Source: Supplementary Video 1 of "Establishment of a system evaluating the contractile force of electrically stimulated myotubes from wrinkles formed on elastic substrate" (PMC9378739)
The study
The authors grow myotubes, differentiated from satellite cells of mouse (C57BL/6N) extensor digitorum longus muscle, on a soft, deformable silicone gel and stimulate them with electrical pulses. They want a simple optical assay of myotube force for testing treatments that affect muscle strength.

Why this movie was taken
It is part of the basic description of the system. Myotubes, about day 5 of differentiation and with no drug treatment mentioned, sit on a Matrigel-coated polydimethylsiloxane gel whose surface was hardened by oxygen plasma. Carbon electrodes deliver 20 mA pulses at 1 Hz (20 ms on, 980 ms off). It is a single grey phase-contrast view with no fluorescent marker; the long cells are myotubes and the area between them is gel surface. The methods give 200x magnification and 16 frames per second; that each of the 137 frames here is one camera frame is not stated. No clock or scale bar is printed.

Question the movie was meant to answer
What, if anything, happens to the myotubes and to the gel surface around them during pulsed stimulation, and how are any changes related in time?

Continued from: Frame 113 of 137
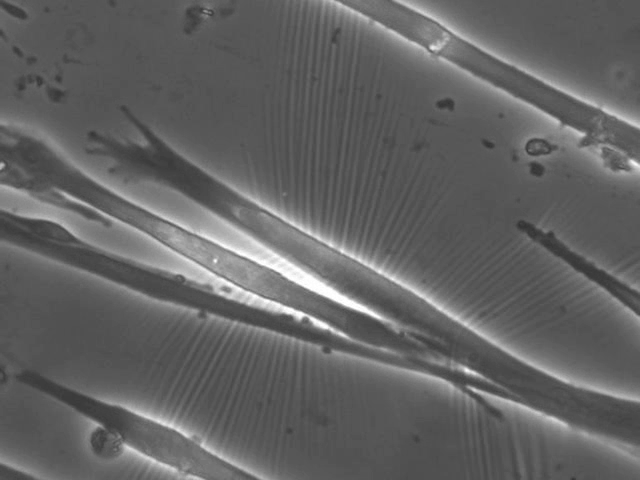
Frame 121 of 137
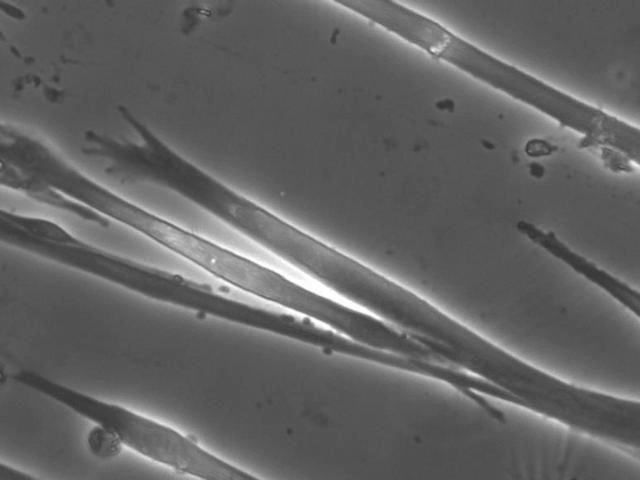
The central myotubes reach peak tension, relax and re-lengthen, completing a sixth twitch. Flank ridges are strongest around 114 to 116, weaken at 117, are faint at 118 and essentially gone by 120, matching the fifth twitch shifted by 19 frames. The splayed tip returns outward while the process beyond the convergence moves the other way, and the granule again overshoots at 117 and 118 before settling, so elastic recoil remains nearly complete, with no visible fatigue.

The peak is staggered across the gel. Ridges near that small process already weaken from 114 and are about half gone by 116, while those toward the tapered neighbour and dark process are still near full strength, then fade later. Different buckling thresholds alone would not easily make one patch fall as another rises, so my earlier threshold explanation is weaker. The myotubes probably develop or release force at slightly different times, perhaps through different calcium or cross-bridge kinetics, although strain redistribution through the shared skin could contribute.

The standing folds below the far end almost flatten around 116 and 117 and re-form by 120 or 121 as the bundle re-lengthens. A small extra tension added by each twitch would have deepened them, so they look more like compression that belongs to the resting shape of the gel.

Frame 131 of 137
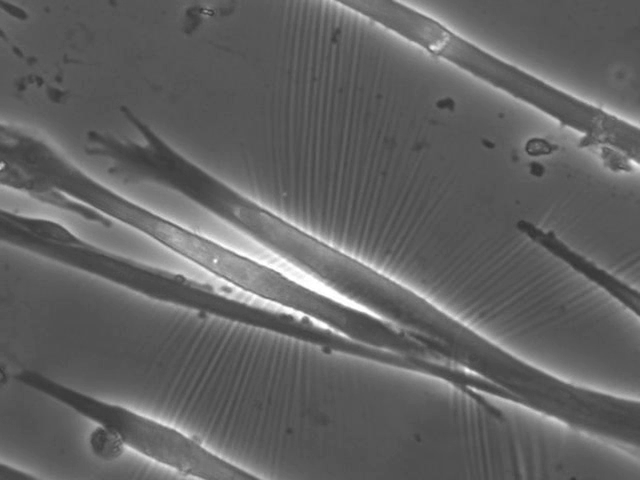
The central myotubes rest through frame 129 and then fire a seventh time, with faint ridges at 130 and the gel strongly buckled on both flanks and between the cells at 131. Smooth flanks and motionless cells late in the rest again argue against spontaneous twitches.

A strict 19-frame cycle predicted onset at 131, so this twitch comes one frame early. The six onsets before it were evenly 19 frames apart with no gradual drift, so a slightly shorter period does not explain it well. A camera frame lost during the preceding rest is the simplest explanation, but slightly early firing of the cells cannot be excluded. Either way, one slip in seven onsets does not weaken the case for pacing.

The splayed tip moves inward, the bright granule about half as far, and the convergence and the process beyond it the opposite way, so the span is again about 1 percent shorter. Sarcomeres therefore probably still pull both ends inward with undiminished force. The standing folds below the far end persisted through rest and deepen at 130, and finer twitch ridges again appear beside them.

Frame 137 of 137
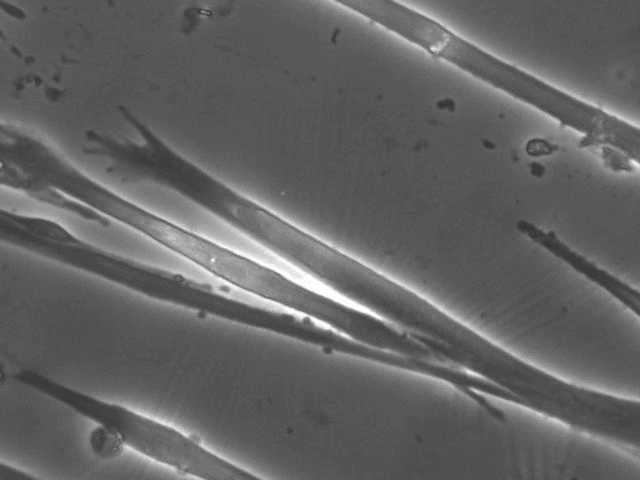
The central myotubes reach peak tension, relax and re-lengthen, completing most of a seventh twitch. Flank ridges are strongest around 132 to 134, weaken at 135, are faint at 136 and almost gone by 137, about one frame sooner than a strict 19-frame repeat. Rise and fall have both moved earlier, so this is a small shift in timing rather than faster relaxation.

The splayed tip returns outward while the process beyond the convergence moves the other way, as cross-bridges presumably detach and the gel recoils, and the granule once more overshoots at 135 and 136. The stagger repeats too: beside the lower myotube, ridges nearer the convergence fade while those toward the tapered neighbour are still strong. At 137, ridges facing the dark process and on the tapered cell's far side remain, that cell's round body is more than half-way displaced, and the folds below the bundle's far end are re-forming.

Across the movie, the gel buckles and flattens with the cells. Shortening and ridges reach half their height within about half a frame of each other, with no visible fatigue. The regular rhythm strongly suggests pacing, but without a pulse marker the delay from pulse to force cannot be measured.

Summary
These multinucleate myotubes grip the gel, so when sarcomeres pull, they shorten only slightly and compress the stiff skin along their axis until it buckles into crosswise ridges. Frame 1 catches one twitch near its peak. Seven more follow, with onsets at frames 17, 36, 55, 74, 93, 112 and 130: 19 frames apart, except for the last interval of 18, probably a lost camera frame. If pacing is 1 Hz, a frame lasts about 53 ms and the movie about 7 s; at 16 frames per second the period would instead be nearly 1.2 s.

In each twitch, ridges peak two to four frames after onset and are nearly gone from the bundle's flanks by about eight, roughly 0.4 s at 1 Hz. Meanwhile the splayed tip and the process beyond the convergence draw together, shortening that span by about 1.3 percent, then recoil. Calcium release, cross-bridge cycling and SERCA uptake probably set this time course, but none is visible. The flanks rest smooth between twitches, without visible fatigue or extra twitches.

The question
The myotubes twitch rhythmically, and the gel around them buckles and flattens in step. Shortening and ridges start in the same frame (17, 36, 93), reach half height within about half a frame of each other, peak within a few frames and reverse together (19–26, 38–45, 95–102). Shortening is slightly ahead at onset and has a longer tail after the bundle's ridges vanish, as expected if skin buckles only above a threshold. Frames 56 and 94 show nearly the same ridge pattern in different cycles; frame 26 shows it almost erased.

The movie answers clearly that cells and gel change together. It answers only partly for stimulation: the steady rhythm strongly suggests pacing, but without a pulse marker or unstimulated control here, neither pulse dependence nor pulse-to-force delay is shown. Companion movies help. A needle moving a myotube raises similar ridges, and in a tetanus movie the gel is smooth, stays ridged for one long stretch matching a stimulus train, then smooths again. Ridges indicate compression, not calibrated force.

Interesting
First, relaxation is staggered between cells. Ridges near the convergence fade while those around the tapered neighbour stay strong (114–118, 132–137), and that cell's round body returns about two frames after the bundle's tip, so it probably contracts itself and relaxes later. The long myotube's seam moves along its own axis, unlike the gel beside it, so it probably contracts too; the dark process's tip moves with the gel and may be carried. I am sure of the stagger, moderately so of its cause. Calcium imaging, or detaching the bundle during pacing, would test it.

Second, the middle myotube relaxes unevenly. In every twitch its granule overshoots its resting place toward the upper end (22–24, 98–100), probably because one stretch of the cell holds tension after the next lets go. Sarcomere lengths in isolated myofibrils also vary non-randomly over repeated activations [PMC10808998]. Labelled Z-discs would show whether sarcomeres here do the same.

Third, folds below the bundle's far end are present at every rest, deepen for a frame at onset, flatten at peak and re-form as the bundle re-lengthens (17–27, 112–121). The twitch therefore relieves them rather than adding to them, while finer ridges form beside them. They could mark resting compression of the skin or a crease. Blocking sarcomeric myosin with BTS, then all myosin II with blebbistatin, then removing the cells would distinguish these.

